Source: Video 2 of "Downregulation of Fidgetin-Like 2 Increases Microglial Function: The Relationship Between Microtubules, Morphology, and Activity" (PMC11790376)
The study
The authors use nanoparticle-encapsulated siRNA against FL2 in cultured primary microglia, isolated from mixed glial cultures of 2-day-old Sprague-Dawley rats, and test what FL2 does in microglial shape, movement, phagocytosis and cytokine secretion.

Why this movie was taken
It is the representative movie of the negative-control group (SiCon: nanoparticles carrying a non-targeting siRNA, 20 nM) in a basal motility assay; companion movies show PBS-treated and FL2-siRNA-treated cells. No inflammatory stimulus or attractant was added. Single grayscale panel of unlabelled cells in transmitted light (apparently phase contrast), with no fluorescent marker. Cells are on the plastic bottom of a 24-well plate, imaged with a 10X objective in an incubator microscope, starting 24 h after treatment. One image every 10 min for 6 h (37 frames), played at 3 frames per second. In such sequences the authors tracked cell body (soma) centres, after correction for image drift. No scale bar or clock is printed.

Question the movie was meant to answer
How do microglia given the control siRNA move over 6 h (how fast, how far, and with or without a preferred direction)?

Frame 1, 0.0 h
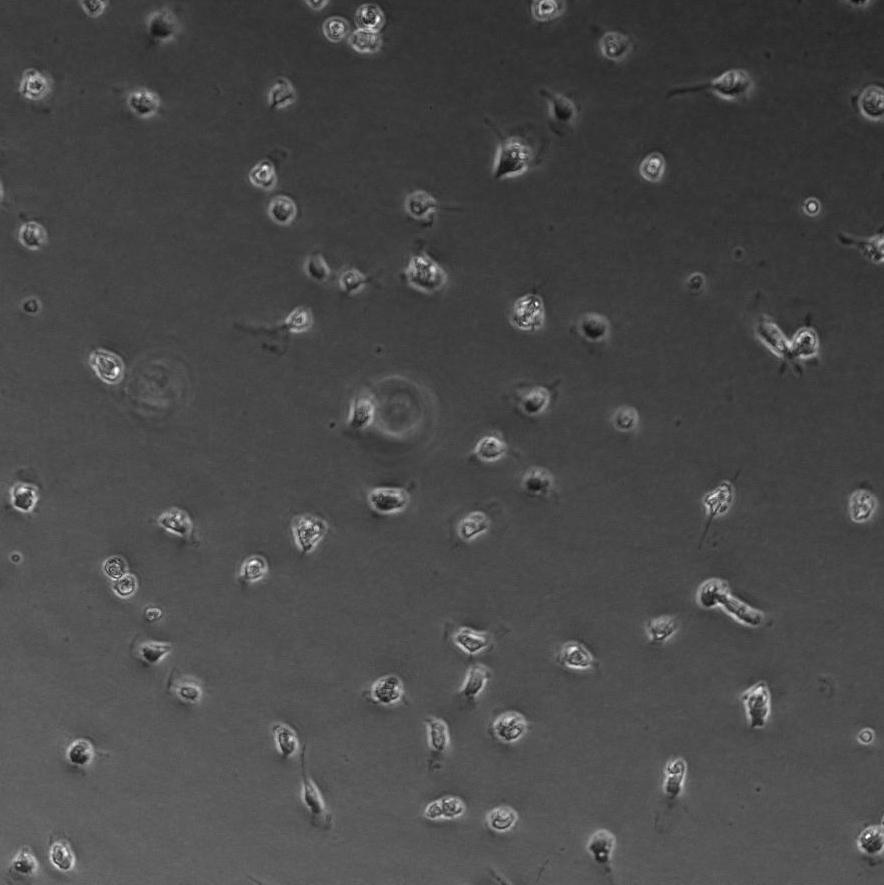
These cells are primary microglia, the brain's resident macrophages, taken here from newborn rat cultures and sitting on culture plastic without the neurons and astrocytes that normally surround them. A microglial cell crawls by pushing out an actin-driven front, gripping the substrate and pulling its soma forward by actomyosin contraction. Microtubules help to stabilise processes, carry cargo and set which end leads. In other migrating cells, FL2 sits at the leading edge and is proposed to restrain movement by paring down labile microtubules near the cortex (PMC11895163). The non-targeting siRNA should leave FL2 in place, so this movie tests how the cells wander with no attractant to guide them, and, beside the PBS group, whether nanoparticle delivery alone is tolerated.

The population is sparse and mixed in shape. Most cells are compact, with a rounded or oval soma and only stubby protrusions, while a minority are polarised, drawn out into a spindle or carrying one long thin process. These long axes point in different directions, giving no hint of a shared cue. Many somata look granular, probably from vesicles and lysosomes. A few cells touch in pairs or clusters, which could be contact or recent division. Some small, smooth round bodies are probably dead cells or fragments. One still cannot show whether a process is a leading front or a trailing tail.

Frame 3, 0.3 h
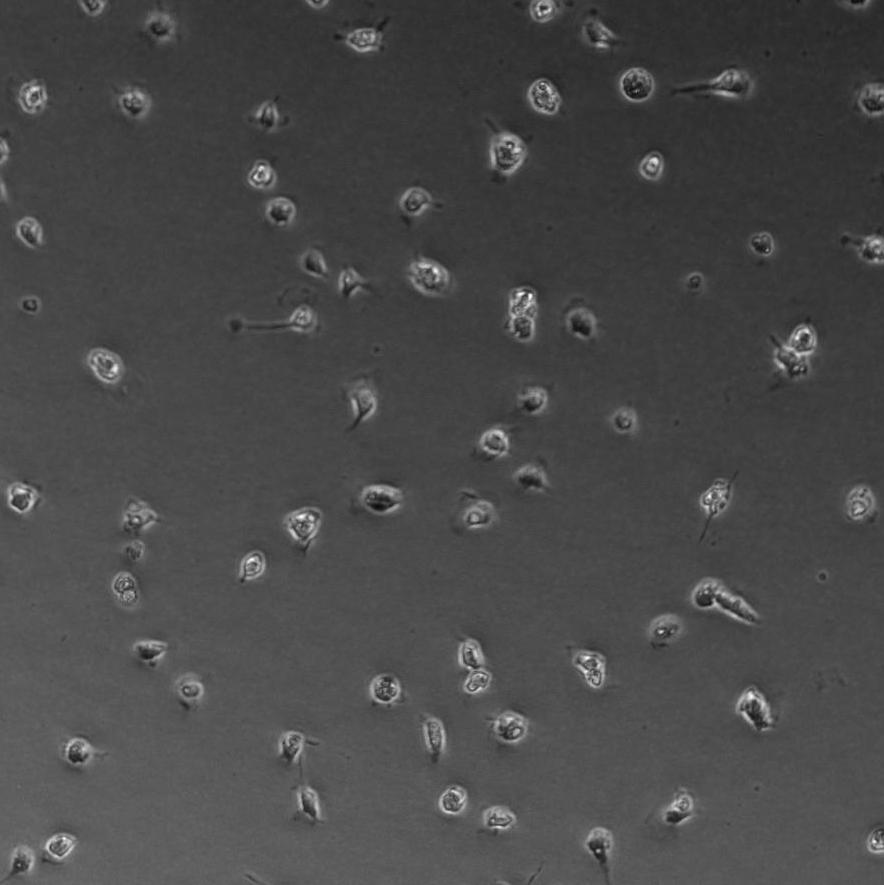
The microglia are remodelling their edges faster than most of them move their bodies, as expected of unguided cells that probe by actin protrusion and commit to a direction only briefly. Most somata have shifted by less than their own width, while a few have crawled about one body length, in different directions. The large cell with a trailing point and a long process becomes compact within 10 min, then puts out short processes again. Another cell has straightened its faint, long process into a firm strand with a swollen tip while its soma hardly moved; microtubules probably support the strand.

Contacts also change: two neighbouring cells now touch, and a granular cell has become two-lobed, which could be late division or an overlapped cell emerging.

Some cells are only loosely attached. Two rounded members of a cluster have gone, while the survivor has spread. Near one small round body, a ring-like cell and then a granular one appear, each more than a body width from the last, so these are probably loose cells drifting past rather than one cell settling.

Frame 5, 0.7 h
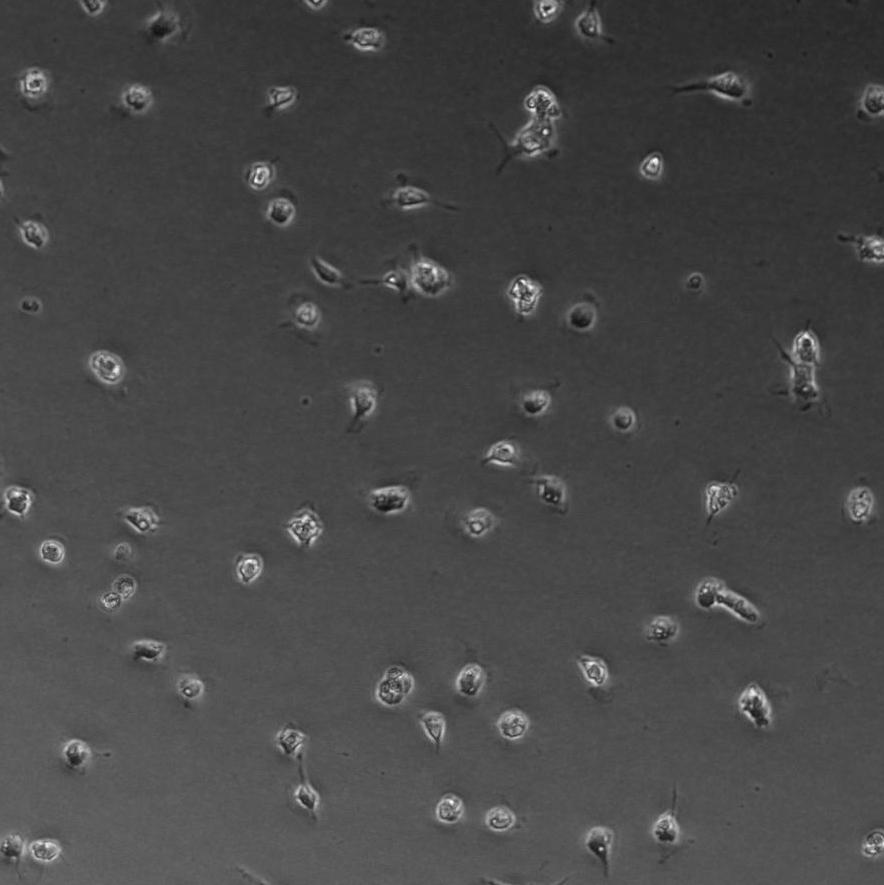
The microglia are now turning some shape changes into real travel, though each commitment is brief and direction differs from cell to cell. A small cell near the large granular one stretches toward it, then brings its soma alongside within 20 min, leaving a thin tail behind. That process is therefore trailing, probably held by adhesions the rear has not yet released. The encounter could be chance or a local signal from the neighbour. Higher up, a big cell flattens, then extends to meet a granular cell, leaving two long processes on the far side.

The firm strand with the swollen tip buckles and is gone by 0.7 h, while its soma stays put. It was a short-lived probe, so any microtubule support was quickly undone. A two-lobed granular body has compacted rather than split, which weakens division as its explanation.

Several round cells vanish, and one appears for a single frame, most likely drifting loose, so not every displacement is crawling.

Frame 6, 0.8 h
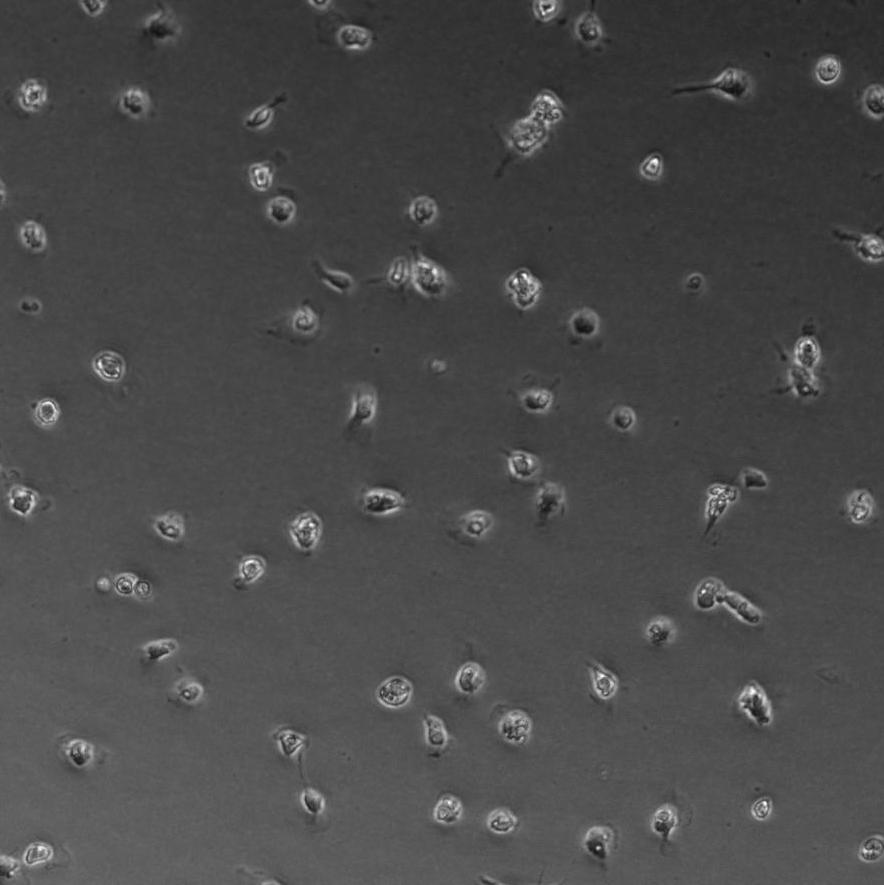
Several microglia swap a drawn-out shape for a compact one within this 10 min, the retraction half of their probing cycle. The spindle cell above the large granular microglia pulls in both ends and rounds up with little soma displacement. Elsewhere, cells lose most of a long process, and the big paired cell loses one of its two. Actomyosin contraction with adhesion release is the likely cause; slight focus change could hide the thinnest remnants.

Others travel. A compact cell in the upper left stretches and shifts its soma about a body length, leaving a tail over the place it just left, again marking that process as the rear. Two further cells advance nearly a body length, on different headings, so no shared direction appears.

The multi-lobed body is now one smooth oval, further evidence against division. Round cells appear and disappear, and a loose trio rearranges, probably drifting. A flat cell beside a granular one may have emerged from beneath it or arrived between frames.

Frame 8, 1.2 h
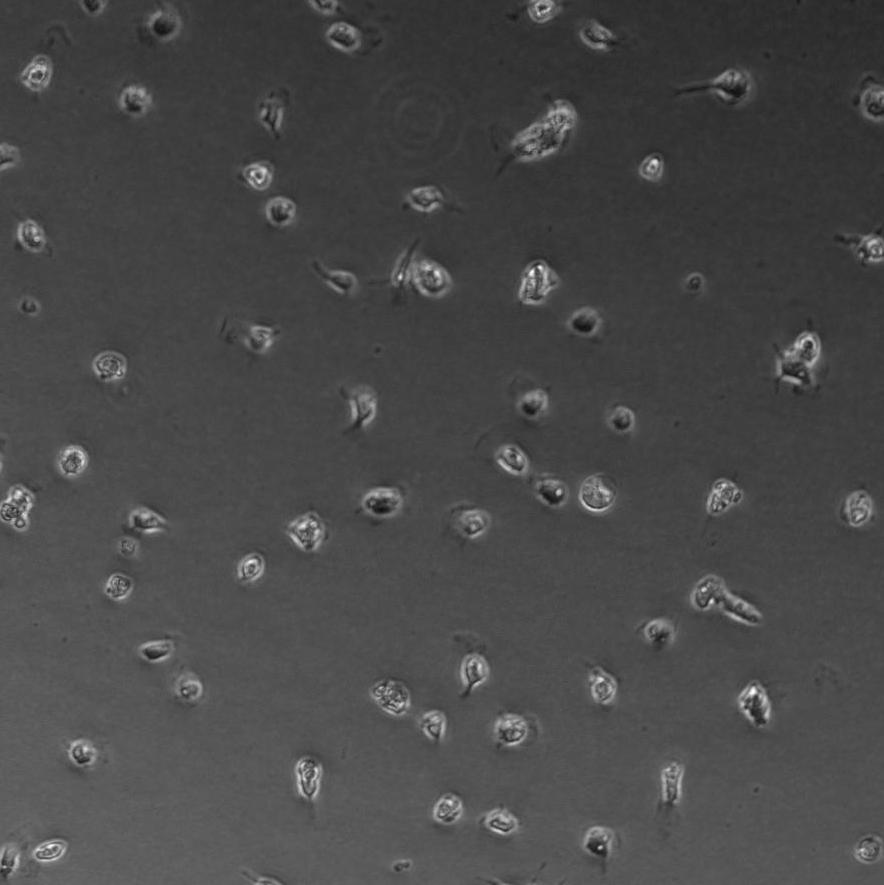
The microglia continue to explore with brief, individual commitments, and this interval shows a process acting as the front. The cell below and left of the small spindle reaches further ahead by 1.0 h with a broad, faint process, and by 1.2 h its soma has advanced about a body length along it. Probably the front gripped the plastic and contraction then pulled the body forward. Near the bottom, another cell moves a similar distance on a different heading, its tail staying behind.

Other cells re-polarise in place: a round one sends out a process on one side, loses it, then stretches along another axis within 20 min. By contrast, the long-process cell at upper right barely changes, so a stable process need not produce travel.

The large pair now shares one outline, probably through overlap; fusion cannot be judged. Round cells still come and go, and the flat cell beside the granular one has vanished, so it was probably loosely attached.

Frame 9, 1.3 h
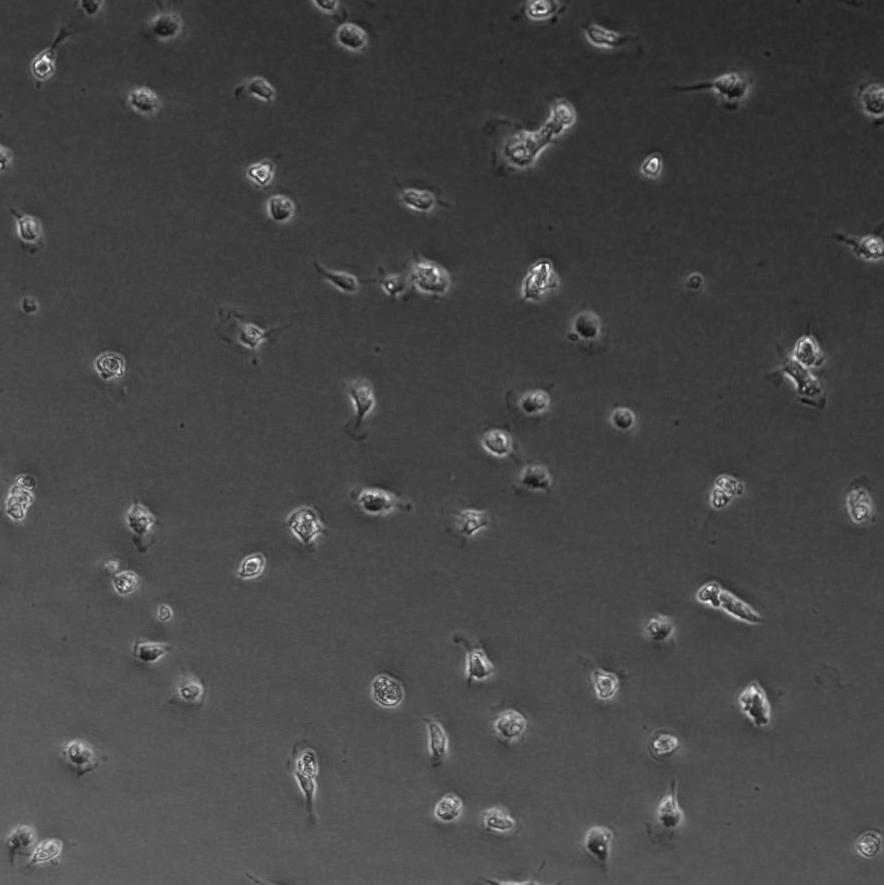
The microglia are completing the extend-and-pull cycle within one 10 min interval. Near the bottom right, the columnar cell had a faint process below it at 1.2 h. By 1.3 h its soma has advanced about a body length along that line, and a thin tail spans the place it left. This is a return trip: the soma is back near the site it held at 0.7 to 0.8 h, so the crawling has brought little net gain.

Front and rear also remain negotiable. The lower-centre cell with a broad, faint front and a thin opposite tail has drawn in the tail and widened there, while the former front has narrowed to a strand and its soma has hardly moved. It may be reversing polarity, probably by local actin and adhesion turnover.

The large pair pulls out into two bodies joined by a narrow bridge, one spreading a thin lamella, which favours overlap over fusion. Two central neighbours shift the same way, perhaps by chance or drift, but others keep different headings. The smooth round cell beside them vanishes and another appears lower right, again suggesting loose cells.

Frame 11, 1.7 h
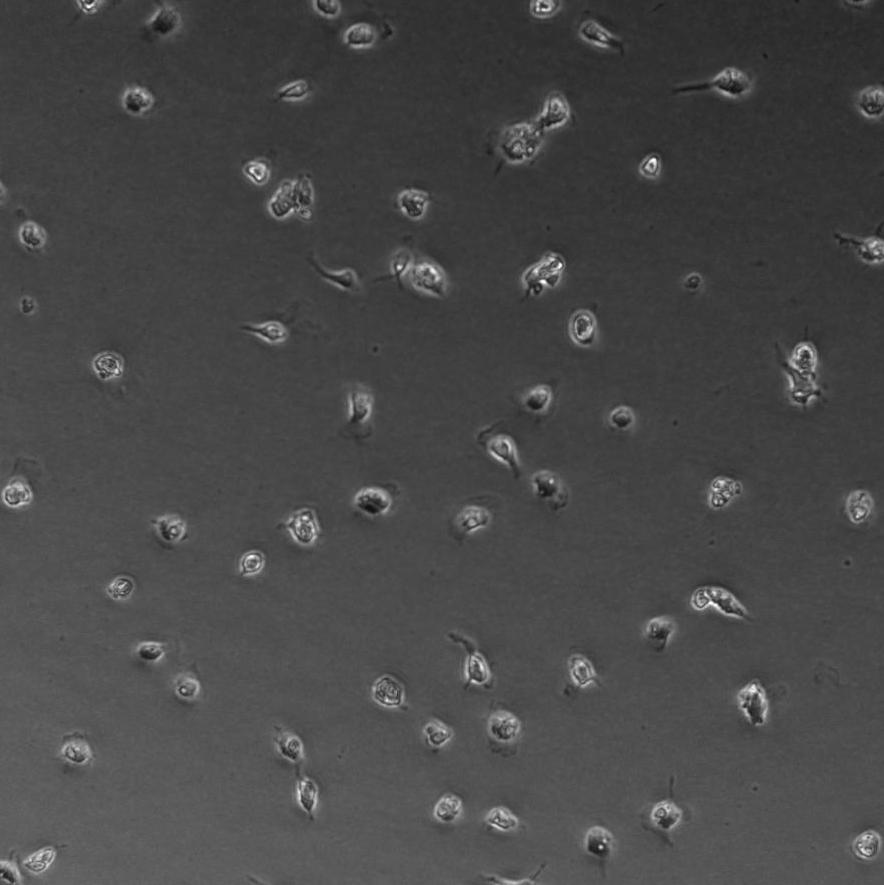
The microglia are moving in bursts: a soma jumps, then pauses while the cell re-forms its front. One cell at left swings its axis and shifts about a body length by 1.5 h, then hardly moves. A lower-right cell advances along its faint process and also stalls. The columnar cell has stopped too, flattening at the front with its tail still attached behind. By contrast, a small cell near the upper left keeps one heading through both intervals, so persistence varies between cells.

A many-branched cell simplifies into a tapered tail and a faint opposite fan, probably as one actin front suppresses its competitors. The lower-centre cell keeps its strand but barely travels, so the reversal I suggested remains unproven.

The small microglia beside the large granular one flattens against it, then re-rounds higher up, sliding rather than fusing. Near the bottom, one elongated body parts into two cells by 1.5 h. Two cells joined by a process stood there until 1.0 h, so one had slid over the other and is now coming off; division is not needed to explain it. Another round cell suddenly gains a neighbour, probably a settling cell.

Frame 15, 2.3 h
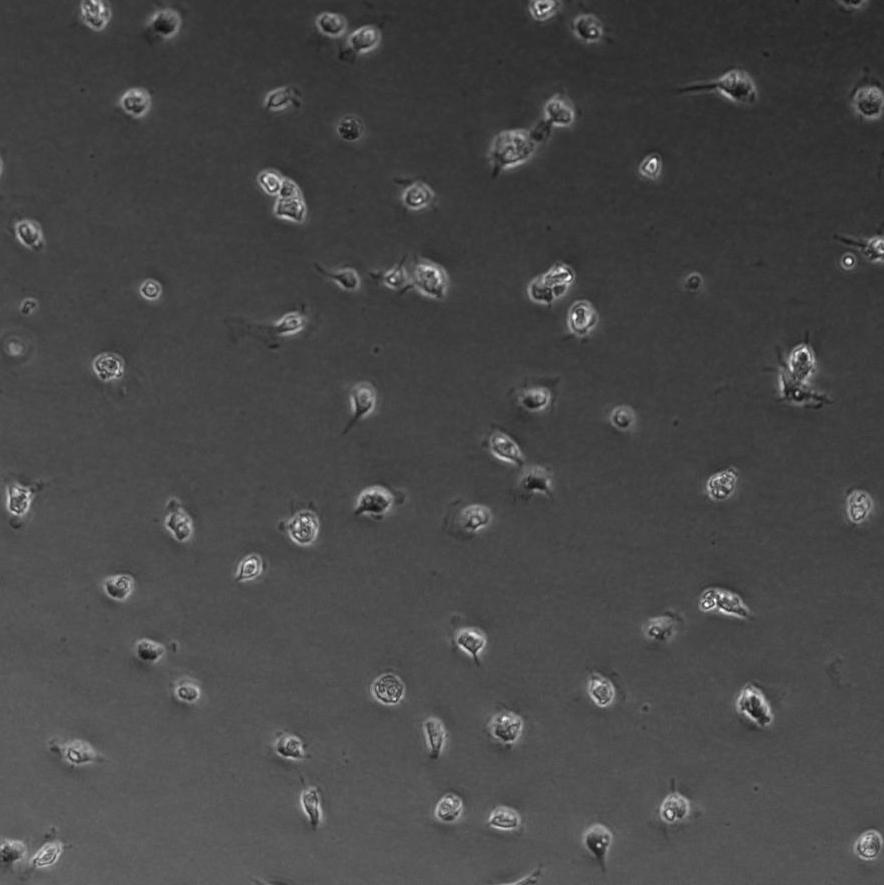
The microglia are now showing how much probing yields little net travel. The small cell beside the large granular microglia stretches away toward another neighbour from 1.8 h, spans much of the gap, and by 2.3 h is compact beside its first partner again. Its rear probably never fully released, though a local attraction is possible. The once many-branched cell follows its faint fan for more than a body length by 2.0 h, which also takes it back to the site it held at 1.0 h.

Polarity can stand idle as well: the columnar cell keeps its thin process, draws in most of a tapered extension on the opposite side by 2.0 h, and by 2.3 h has shifted only half a body width toward the process it kept. The lower-centre cell, by contrast, takes in its strand and moves its soma about a body length that way, leaving a tail behind. That strand was its front, so the reversal I suggested now looks wrong.

In the large pair, one cell throws out a broad lamella at 2.2 h and loses it within 10 min, while the bridge between them persists. Two central cells meet after one extends toward the other. Several round bodies appear at 2.3 h, one out of focus, supporting loose cells settling or drifting.

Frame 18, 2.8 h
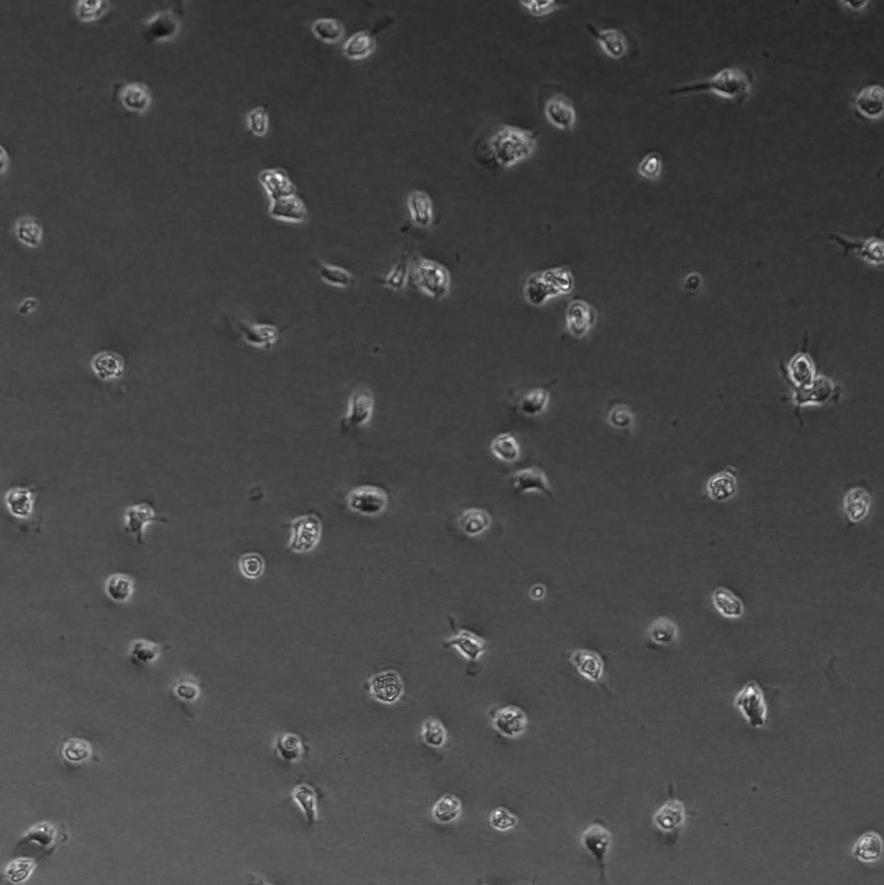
The microglia are still re-polarising one by one, and the large pair has finally parted. Its bridge is gone by 2.5 h, and the bigger granular cell then carries a broad lamella on the side facing away from its former partner, although its soma hardly moves. Separation supports contact or overlap rather than fusion. Turning away could be contact inhibition of locomotion, but one encounter cannot show that.

The spindle cell with the faint fan briefly extends processes at both ends, then its soma advances about a body length toward the fan, close to the place it occupied at 1.2 to 1.3 h. An upper-left cell travels a similar distance, trailing a tail until 2.7 h, then becomes compact. Another near the top right heads a different way, also tail behind. Retraction need not produce travel: a mid-field cell shortens its long tail over 20 min with little soma shift.

Some attached cells are failing. At left, a spindle present since the start loses its tail, shows a second rounded lobe at 2.5 h and is a smooth ball by 2.8 h, probably losing adhesion. At right, the long two-lobed granular body becomes a single small oval within 10 min by 2.7 h, so one partner probably came off. A large round body seen only at 2.5 h was probably a loose cell drifting through.

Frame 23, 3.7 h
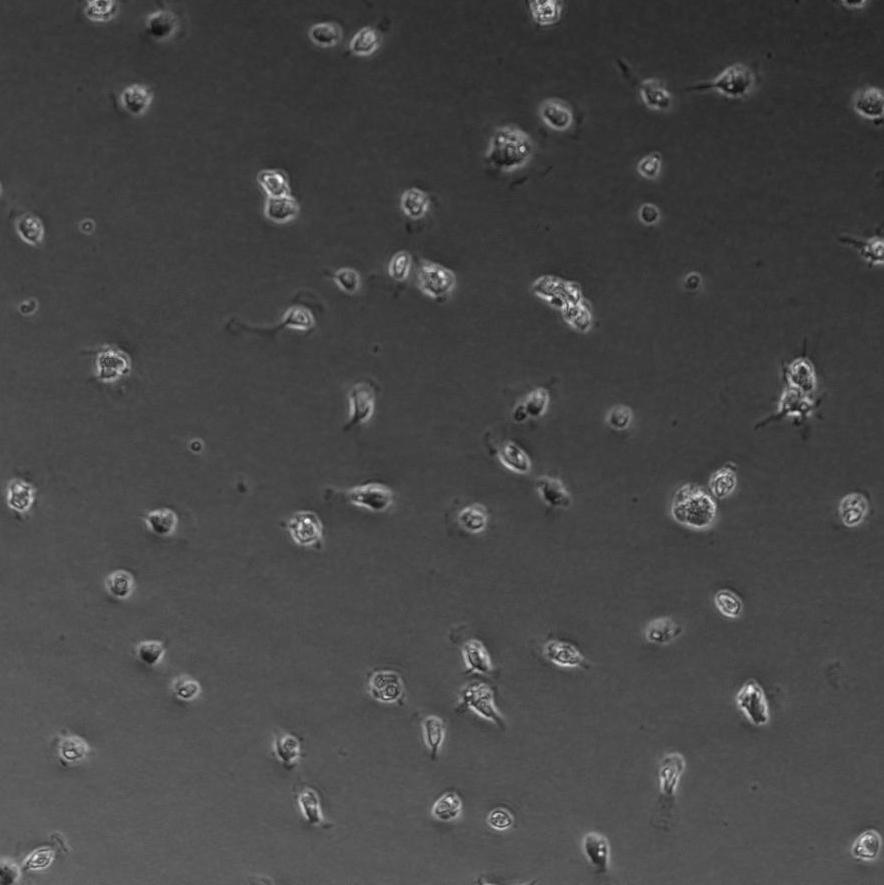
The microglia are still travelling in separate extend-and-pull bursts, and some now retrace their own paths. The columnar cell near the bottom right spreads a faint, broad sheet by 3.3 h and has pulled its soma into that space by 3.5 h, onto the place it held at 1.2 h. A wispy tail then marks its rear, probably where adhesions release last. The cell that had followed its faint fan likewise turns back by 3.2 h and regains the site it held at 2.2 h by 3.3 h. It then extends a thin strand with a swollen tip over the vacated ground while its soma stays put, so this is new outgrowth rather than a stretched tail.

Other cells run into each other. A polarised cell enters from the left edge by 3.2 h and covers a granular microglia that had hardly moved since the start; at 3.5 to 3.7 h they form one body smaller than the two together, through overlap or uptake. Right of centre, a rounded cell joins a two-lobed granular body into a chain by 3.5 h. An upper-right cell moves over a body length toward the long-process cell, whose soma barely shifts. The rounded spindle at left has gone by 3.0 h, so it detached. The large granular body appearing beside a cell at 3.7 h probably drifted in, since nothing there grew into it.

